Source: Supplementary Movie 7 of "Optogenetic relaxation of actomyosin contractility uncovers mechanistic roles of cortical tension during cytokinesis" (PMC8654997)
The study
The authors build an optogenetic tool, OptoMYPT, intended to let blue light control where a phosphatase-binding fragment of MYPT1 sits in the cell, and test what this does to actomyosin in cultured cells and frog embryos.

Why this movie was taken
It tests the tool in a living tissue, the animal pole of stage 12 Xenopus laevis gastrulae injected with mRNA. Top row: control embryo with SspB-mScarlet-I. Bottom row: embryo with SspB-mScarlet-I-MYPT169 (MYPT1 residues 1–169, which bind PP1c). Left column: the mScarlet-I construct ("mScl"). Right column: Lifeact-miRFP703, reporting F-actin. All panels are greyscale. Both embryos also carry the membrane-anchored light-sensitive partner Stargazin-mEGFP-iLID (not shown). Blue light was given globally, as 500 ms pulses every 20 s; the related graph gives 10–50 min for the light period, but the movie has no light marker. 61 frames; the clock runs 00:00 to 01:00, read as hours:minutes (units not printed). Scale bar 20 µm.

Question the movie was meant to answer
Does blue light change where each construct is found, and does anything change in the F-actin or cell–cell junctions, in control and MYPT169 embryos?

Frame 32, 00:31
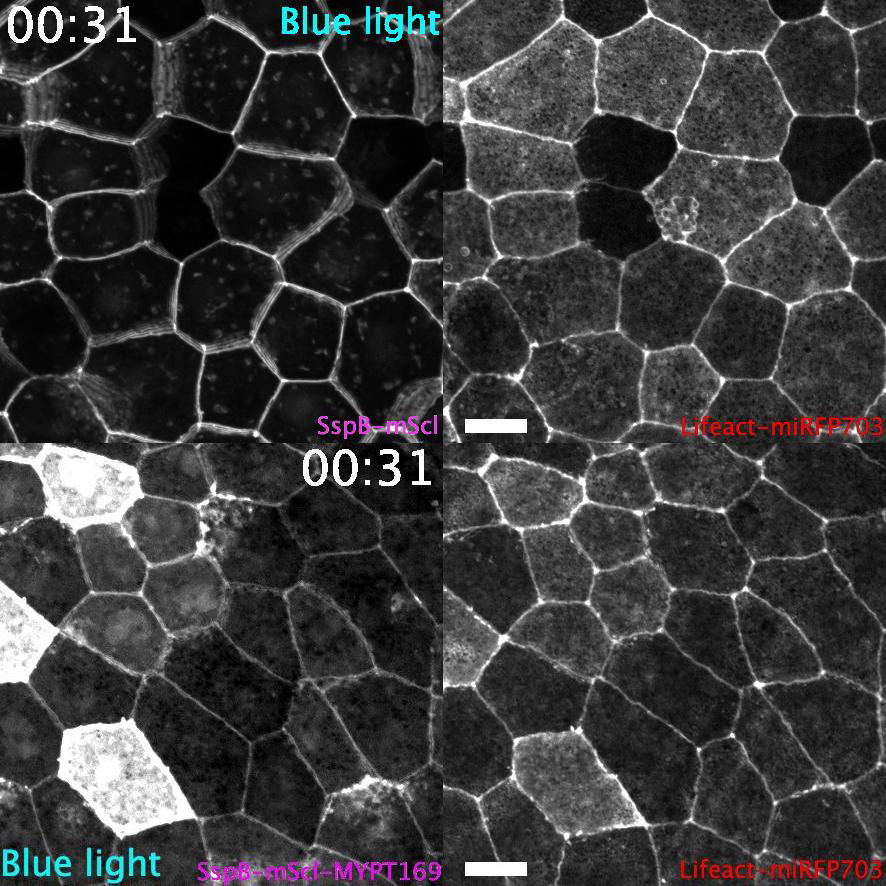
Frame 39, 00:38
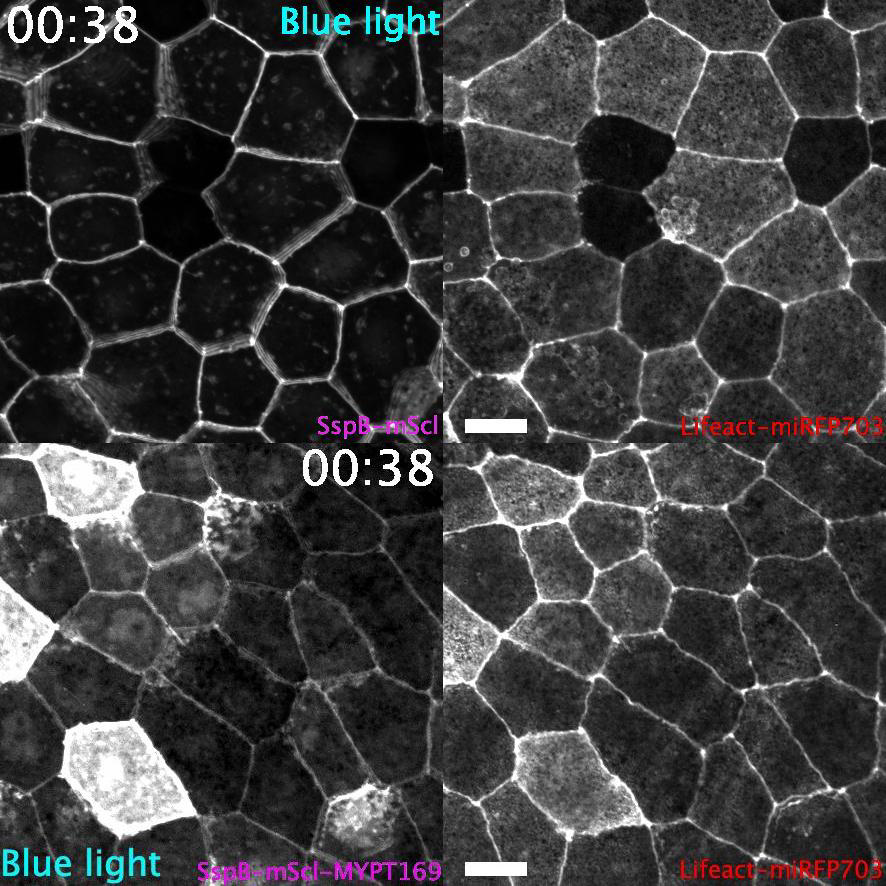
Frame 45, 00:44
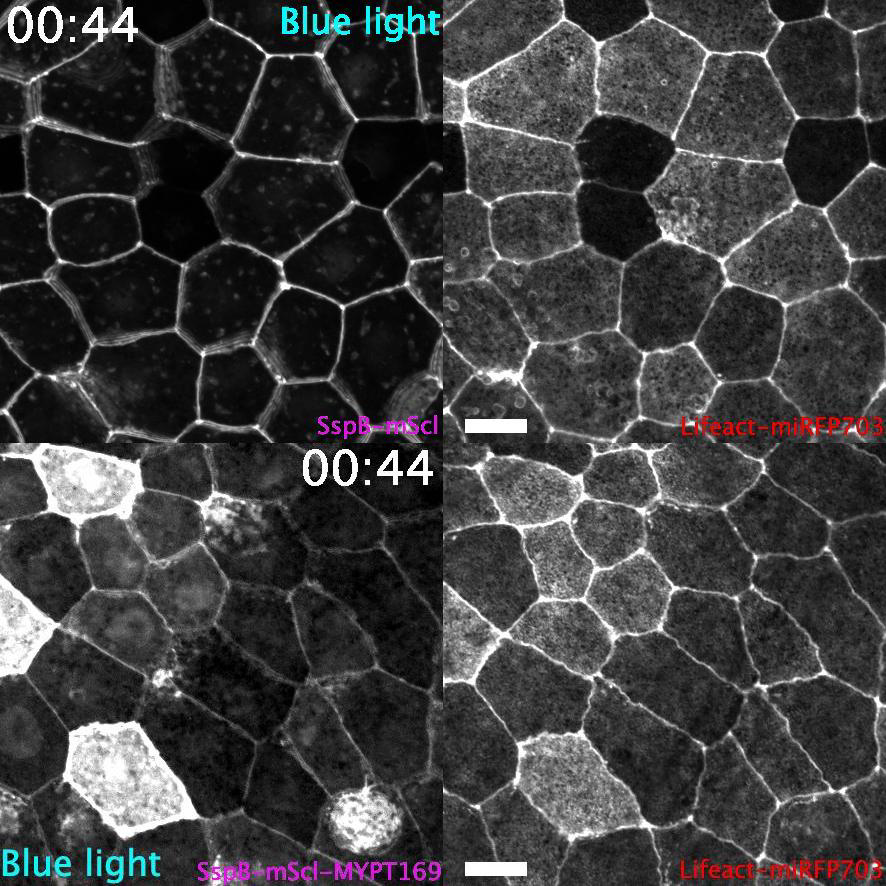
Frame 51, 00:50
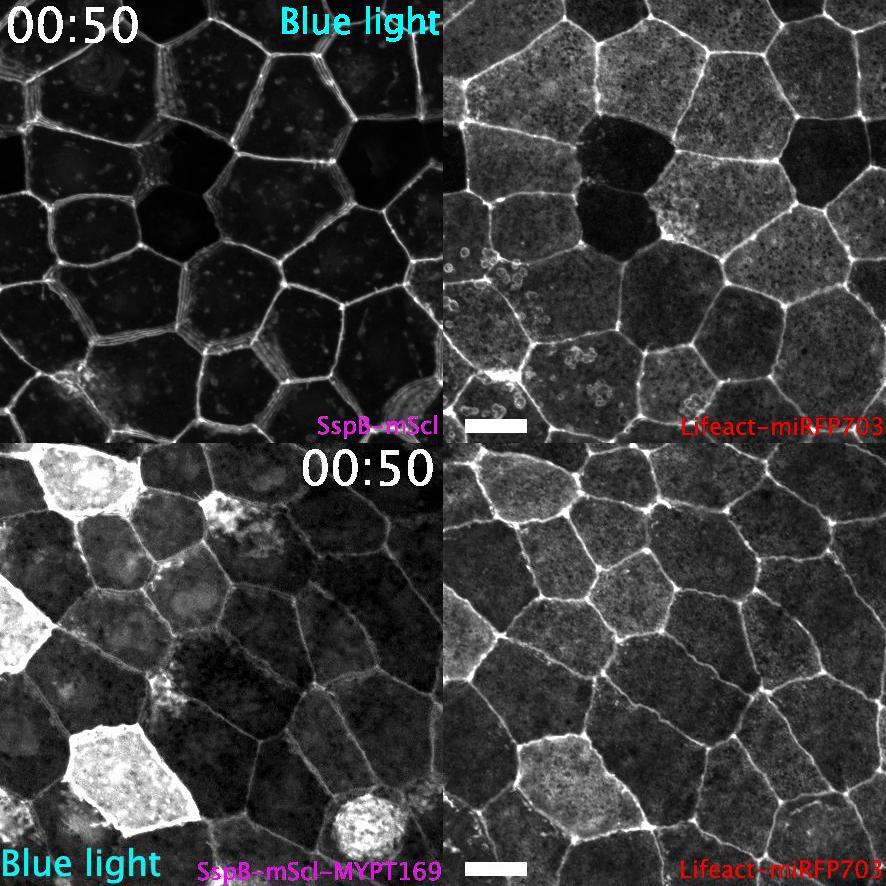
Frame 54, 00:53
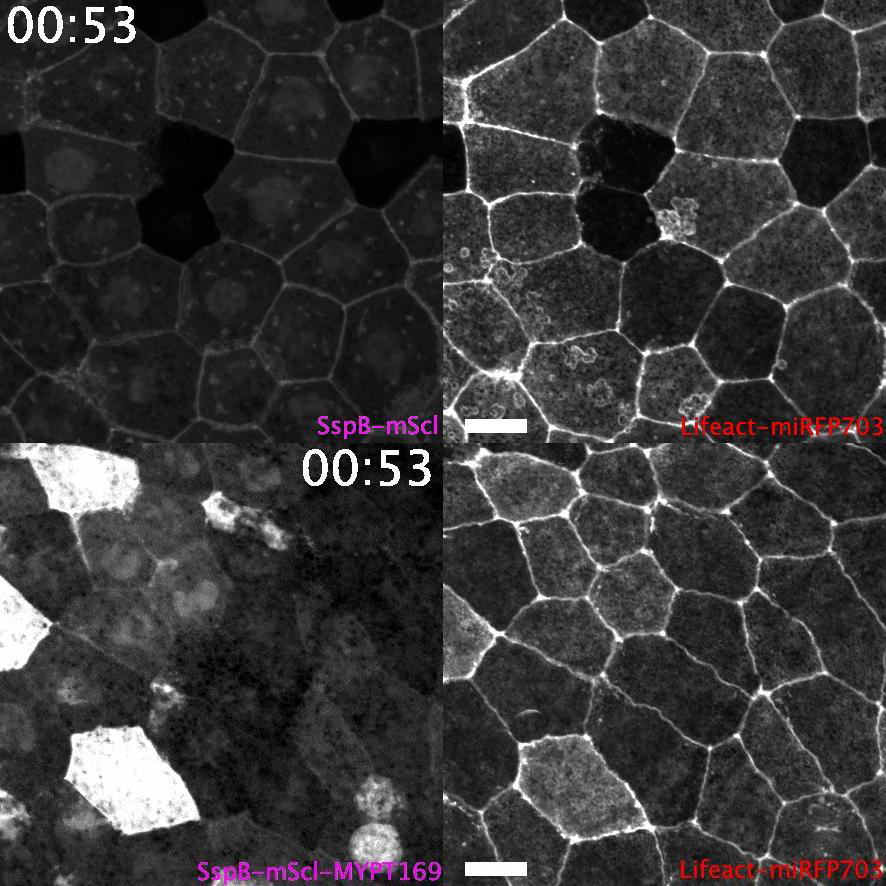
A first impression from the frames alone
High expressers spread construct-rich fringes under or along their neighbours, and one border stays marked after release. Seen: around 00:30 to 00:44, hazy construct-rich wedges grow inside small cells next to two saturated cells. They start at the bright cells' edges or corners, while the apical Lifeact outlines stay put. From 00:53 to 01:00 a thin bright line still runs from a corner of one high expresser along a border between two dimmer cells, after nearly all other border signal has gone. Inference: these are probably basal or lateral protrusions of the high expressers, filled with cytoplasm and so still visible once iLID lets go. Lower cortical contractility can favour protrusion (established in other cells), so hidden basal spreading could be a response of the highest expressers that apical junction measurements miss. Alternatives: ordinary basal protrusions, a focal shift, or SspB retained locally on that membrane.

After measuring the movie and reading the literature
Hidden cell processes slide beneath frog skin cells
In one frog embryo, bright material lies beneath the surface outlines of cells next to three very bright cells, but it changes before, during and after the light, and a control embryo shows similar hidden fringes, so the movie does not show that the light caused it.

The movie cannot show whether light caused these structures: there is one MYPT169 embryo, no z-stack, no membrane marker for the owner and no equally bright SspB-only cell. What can be tested is whether the fringes are real, whether they follow the light, and whether a control embryo lacks them.

They are real. The stage-12 animal pole has a surface epithelium over deep ectoderm cells. Round 3 of 3 saturated cells, bright construct lies outside Lifeact outlines that hardly move. One border near a saturated cell keeps about 45% of its contrast after release (86 to 39), while 6 of 7 clearly recruited borders fall to 6 or below; the seventh is covered by a mottled body. It had little contrast before light and carries Lifeact beads. I infer a thin, cytoplasm-filled process; its owner is unknown.

They do not follow the light simply. Light changes contrast within one frame, so only slopes inside each phase count. The left cell's fringe grew before light (79 to 609 px). All three fringes shrank during the first 15 minutes of light, all three grew at f27-39, two then shrank under light, and the lower one grew fastest after light. The shared growth at f27-39 is the evidence for a delayed response, and it counts against my reading.

The control does not lack them. Inside 3 of 3 non-expressing cells of the SspB-only embryo, construct-positive area changes by up to +84 and -96 px per frame, as fast as in the MYPT169 embryo, with stripes of slanting wall and a lamellipod-like shape. Their changes are not synchronous, however, and their outlines are imperfect.

Not all fringes start at saturated cells. One mottled body appears 50 px from the lower cell and reaches it 19 frames later. Others precede light. One rounds up under a quiet surface outline and becomes two bodies with an actin bar between them: probably a deep cell dividing.

Movie 8 shows ragged fringes also without recruitment, but is too short to show growth. Fig. 3 and Supplementary Fig. 6 measure waviness, length and recoil, not these structures. Deep Xenopus ectoderm cells are already known to send protrusions towards the surface layer (PMC4865533), and ectoderm cells crawl under one another and spread when ROCK is inhibited (PMC7815211). The likeliest account is ordinary hidden motility plus slanting walls, made conspicuous by mosaic, saturated expression. Light-driven spreading remains possible, at about one in ten.

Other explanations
1. Light-induced basal spreading of the highest expressers, about 0.12. For: the 3-of-3 rise at f27-39 (+31 to +48 px/frame), absent as a shared rise in the control; ROCK inhibition makes isolated Xenopus ectoderm spread (PMC7815211). Against: 3 of 3 fall in the first 15 min of light; left cell rose +47 in the dark; top cell back to its dark level by f46-47 under light; lower cell fastest after light (+110). A delayed, outlasting effect is not excluded.
2. Ordinary basolateral protrusions of the saturated cells themselves, independent of light: about 0.3 as the main part of the best mixture (included in its 0.7). For: several wedges touch those cells and the line starts at a corner. Against: one wedge near the lower cell started 50 px away. Saturation prevents a test.
3. Focus, tilt or drift exposing more wall: about 0.15 as the main cause of the slow changes, including the shared f27-39 rise; likely a contributor. Against as sole cause: a body rounding up and one approaching a cell by about 45 px. No z-data to test.
4. Display contrast and recruitment: shown for the one-frame jumps at f12 and f52, not for slopes within phases.
5. SspB kept on one membrane after iLID release: about 0.1 for the line. For: part of its signal (55%) did go at release like other borders. Against: 6 of 7 comparable borders lost it. Aggregation (authors note it for PP1-binding domains) could add to the beads.

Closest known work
Nearest: PMC4865533 (passages opened). Xenopus deep ectoderm cells send dynamic protrusions strongly biased towards the superficial layer, imaged through that layer. Same: tissue and hidden processes under surface cells. Differs: epiboly stages 8-11.5, explants, C3a chemotaxis, no light tool. What is left as new: only that such structures are visible in an OptoMYPT embryo at stage 12; a light effect is not shown.
PMC7815211 (passages opened): untreated Xenopus ectoderm groups send protrusions under adjacent cells; ROCK inhibition makes ectoderm cells spread and migrate within minutes. Differs: dissociated cells on fibronectin, drug.
PMC8654997 (source, opened): protrusion in cultured cells; wavy junctions in Xenopus.
PMC3800127 (passages opened): superficial layer over interdigitating deep cells in the gastrula.
PMC7810754, PMC10173786 (search openings only): basal or junctional lamellipodia in other epithelia. PMC10054466 (search opening only): light-controlled myosin phosphatase in Ciona epidermis.

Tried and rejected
Light on/off comparison of fringe area: rejected, contrast steps in one frame. First border-contrast measure: contaminated by saturated pixels, redone; 4 of its 11 comparison borders recruited too little and were dropped from the count. Fixed-threshold width of the control wall: failed; peak positions only showed 1 to 4 stripes; replaced by the area measure in a check. Control segmentation was over-split, so only the three non-expressing cells were used. Bright-patch fraction over other cells rises 0.007 to 0.017 before light but mixes deep bodies, so it is not a spreading rate. Whether the rounding body's division is tied to light-off was not tested (1 event).

